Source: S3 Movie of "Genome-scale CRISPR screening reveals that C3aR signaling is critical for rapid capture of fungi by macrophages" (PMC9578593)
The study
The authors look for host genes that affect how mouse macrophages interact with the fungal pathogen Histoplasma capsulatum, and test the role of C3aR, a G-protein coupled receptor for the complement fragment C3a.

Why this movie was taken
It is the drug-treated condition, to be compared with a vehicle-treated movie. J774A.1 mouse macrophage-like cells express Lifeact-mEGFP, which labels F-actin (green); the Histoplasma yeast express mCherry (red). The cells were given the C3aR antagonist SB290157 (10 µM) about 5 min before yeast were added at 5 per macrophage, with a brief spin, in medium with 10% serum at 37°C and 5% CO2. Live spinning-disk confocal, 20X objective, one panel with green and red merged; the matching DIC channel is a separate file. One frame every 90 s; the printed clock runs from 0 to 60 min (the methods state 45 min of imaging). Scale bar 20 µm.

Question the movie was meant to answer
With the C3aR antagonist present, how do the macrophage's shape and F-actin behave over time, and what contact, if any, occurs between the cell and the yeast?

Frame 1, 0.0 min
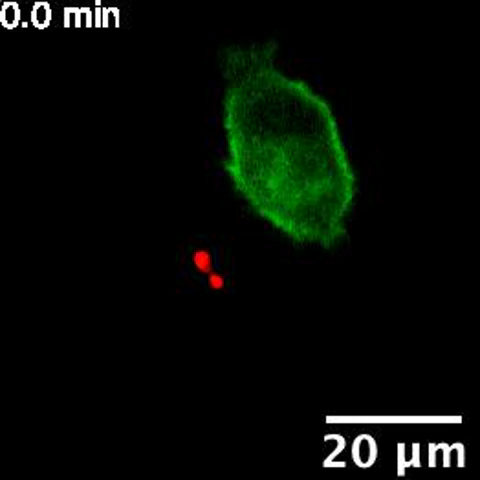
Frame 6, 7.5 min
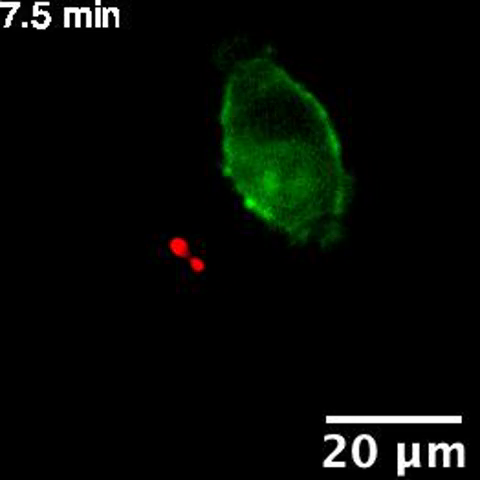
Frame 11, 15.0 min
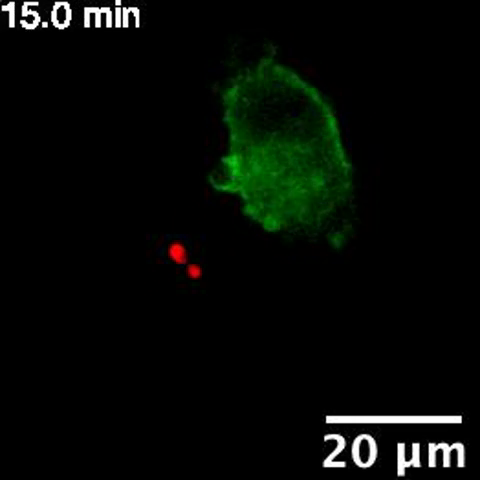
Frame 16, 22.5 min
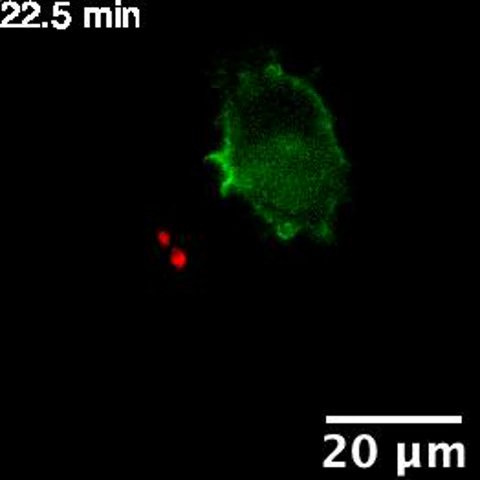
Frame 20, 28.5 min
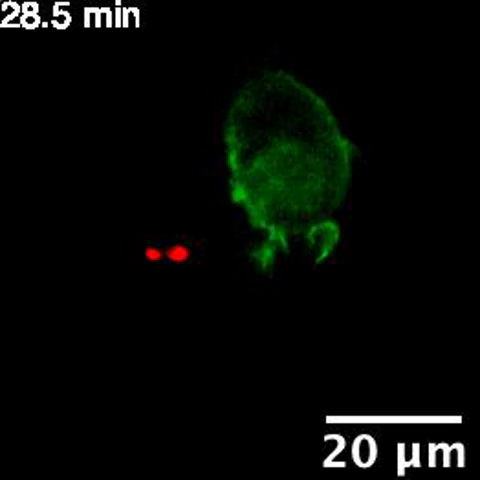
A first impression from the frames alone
Reaching and capture come apart: no sustained reach to yeast 9 µm away, but actin cup-like assembly once yeast drift into contact. Seen: for about 50 min the macrophage ruffles vigorously without a lasting protrusion toward a yeast pair 3-10 µm away. The pair then shifts to the cortex (51-54 min), and Lifeact overlaps one yeast cell at 58.5 min and nearly rings it at 60 min. Established: C3a is soluble and signals through a Gi-coupled receptor, whereas CR3 and other wall receptors act on contact. Inference: the antagonist may remove the long-range directional cue while leaving the local uptake machinery usable, so any uptake defect would be mainly a failure to find yeast. The notes on the vehicle movie describe a directed protrusion across about 20 µm, which fits, but this is one cell per condition and the drug has other reported activities.

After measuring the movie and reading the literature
Drugged macrophage captures late, after yeast drift in
One macrophage treated with a C3a-receptor blocker kept no lasting reach on nearby yeast and began wrapping one only after it drifted into contact, but the paper's forced-contact test in cells lacking the receptor argues that failing to find the yeast is not the main defect.

The test this idea needs, cup timing after verified contact in many treated cells, cannot be run here: there is one treated cell, one vehicle cell and one capture in each. The nearest published test came out against it. Spinning yeast onto C3aR-deficient macrophages, or settling them on ice, does not rescue uptake (S10 Fig).

A macrophage takes up yeast by reaching toward it and then wrapping actin around it on contact. The first reader proposed that the drug removes the first step and spares the second.

Part of the description holds. Before contact at 52.5 minutes the treated cell holds no protrusion on the pair, mostly 5-10 µm from its body. The vehicle cell starts about 22 µm away and has actin over its yeast by 9 minutes. The treated cell's yeast close the last gap themselves: the pair moves 4.6 µm while a free neighbour moves 5.7 µm. At 60 minutes Lifeact covers the yeast and surrounds most of it; random cell-edge positions match in 0 of 150 in that frame and 0.2% of 3,300. Closure is not seen.

Other measurements cut against a clean split. The cell is smooth at first and ruffles strongly only after about 28 minutes. Once it does, the share of protrusion facing the yeast, 0.32, equals the vehicle cell's 0.31, and neither exceeds a rotation test clearly. So persistence and approach differ, not this measure of direction. At 42 minutes actin came within 0.4 µm of the bud and withdrew without capture. From touch to cup took 6-7.5 minutes, against 1.5 or less in the vehicle cell. The vehicle cell, once fed, also ignored a yeast 24-29 µm away in 11 of 11 frames. One cell each cannot decide among these.

The paper already prints this cell, including the 42 and 60 minute frames, and plots slower, less directional protrusions from over 50 tracks per replicate (Fig 6). The antagonist leaves transwell migration intact (S9C), and C3aR-deficient cells nearly catch up by 60 minutes (Fig 3A), so capture is slowed rather than lost. CD18 block (Fig 3I) and PMA rescue (S11D) suggest C3aR also helps activate uptake receptors. The drug has other targets.

Separating reach from capture is established in neutrophils. What is left is narrow: the yeast's own movement and a separate contact-to-cup time, from one event. Splitting the published tracks at first contact would settle it. I judge the finding mostly reported and its inference unsupported.

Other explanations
(1) Reader's view, only short-range search is lost and local uptake is intact (about 10%). For: cup at 60 min; Fig 6C-E. Against: S10, the 42 min failure, slow cup (1 event).
(2) Drug fading or the cell recovering, so ruffling and cup return together late (about 12%). For: ruffling and its yeast-ward share rise only after 28 min. Against: uptake with the drug is still only about 6% at 60 min in BMDMs (Fig 3G, 1 µM) and reduced in elicited macrophages (S11E). Washout untested.
(3) Cell-to-cell variation or a medium disturbance near 50 min (about 13%). For: n = 1; several yeast move or appear together; the vehicle cell ignored its second yeast too, though at 24-29 µm and after feeding. Against, for the group effect only: Fig 6C-E, over 50 tracks per replicate, 2 replicates.
(4) The ring is a passing ruffle or defocus (about 5%). The pair blurs in DIC at 57-58.5 min; the 60 min edge null argues against chance overlap; closure unproven.
Off-target: SB290157 is a partial C5aR2 agonist (EC50 16 µM), and it suppresses uptake more than C3aR deletion does at 60 min (Fig 3A, 3G).

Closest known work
Nearest: PMC9578593 (opened): same cell, same reach defect and late capture; its S10 argues against a pure finding defect. Left as new: only the unreported details above, from one event.
PMC3551912 (passages opened): human neutrophils and zymosan; 52°C serum abolishes chemotactic pseudopods, yet cells engulf particles put into contact by micropipette. Same separation of reach and capture; differs in cell, in serum treatment instead of receptor block, and in IgG supporting uptake.
PMC4466529 (passages opened): neutrophils send complement-dependent pseudopods to Coccidioides 5-15 µm away, then engulf on contact; no C3aR block.
PMC7948798 (passages opened): CR3 uptake by ruffle-derived cups or slow sinking (10-25 min), a possible residual route; no C3aR or fungi.
PMC7859635 (passages opened): SB290157 off-target activity.
PMC4125291 (abstract in search only): C5a-dependent pseudopods to bacteria.

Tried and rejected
First polar analysis unreliable because the dark nucleus broke the mask; repeated, then with three failed frames (22, 32, 33) dropped and a rotation test. This raised the late yeast-ward share from 0.24 to 0.32, so the idea that protrusions never favour the yeast side was dropped. Bleed-through rejected. Chance ruffle overlap rejected for 60 min, not firmly for 58.5 min. Pulling of the yeast not favoured. Repeated frames: none.

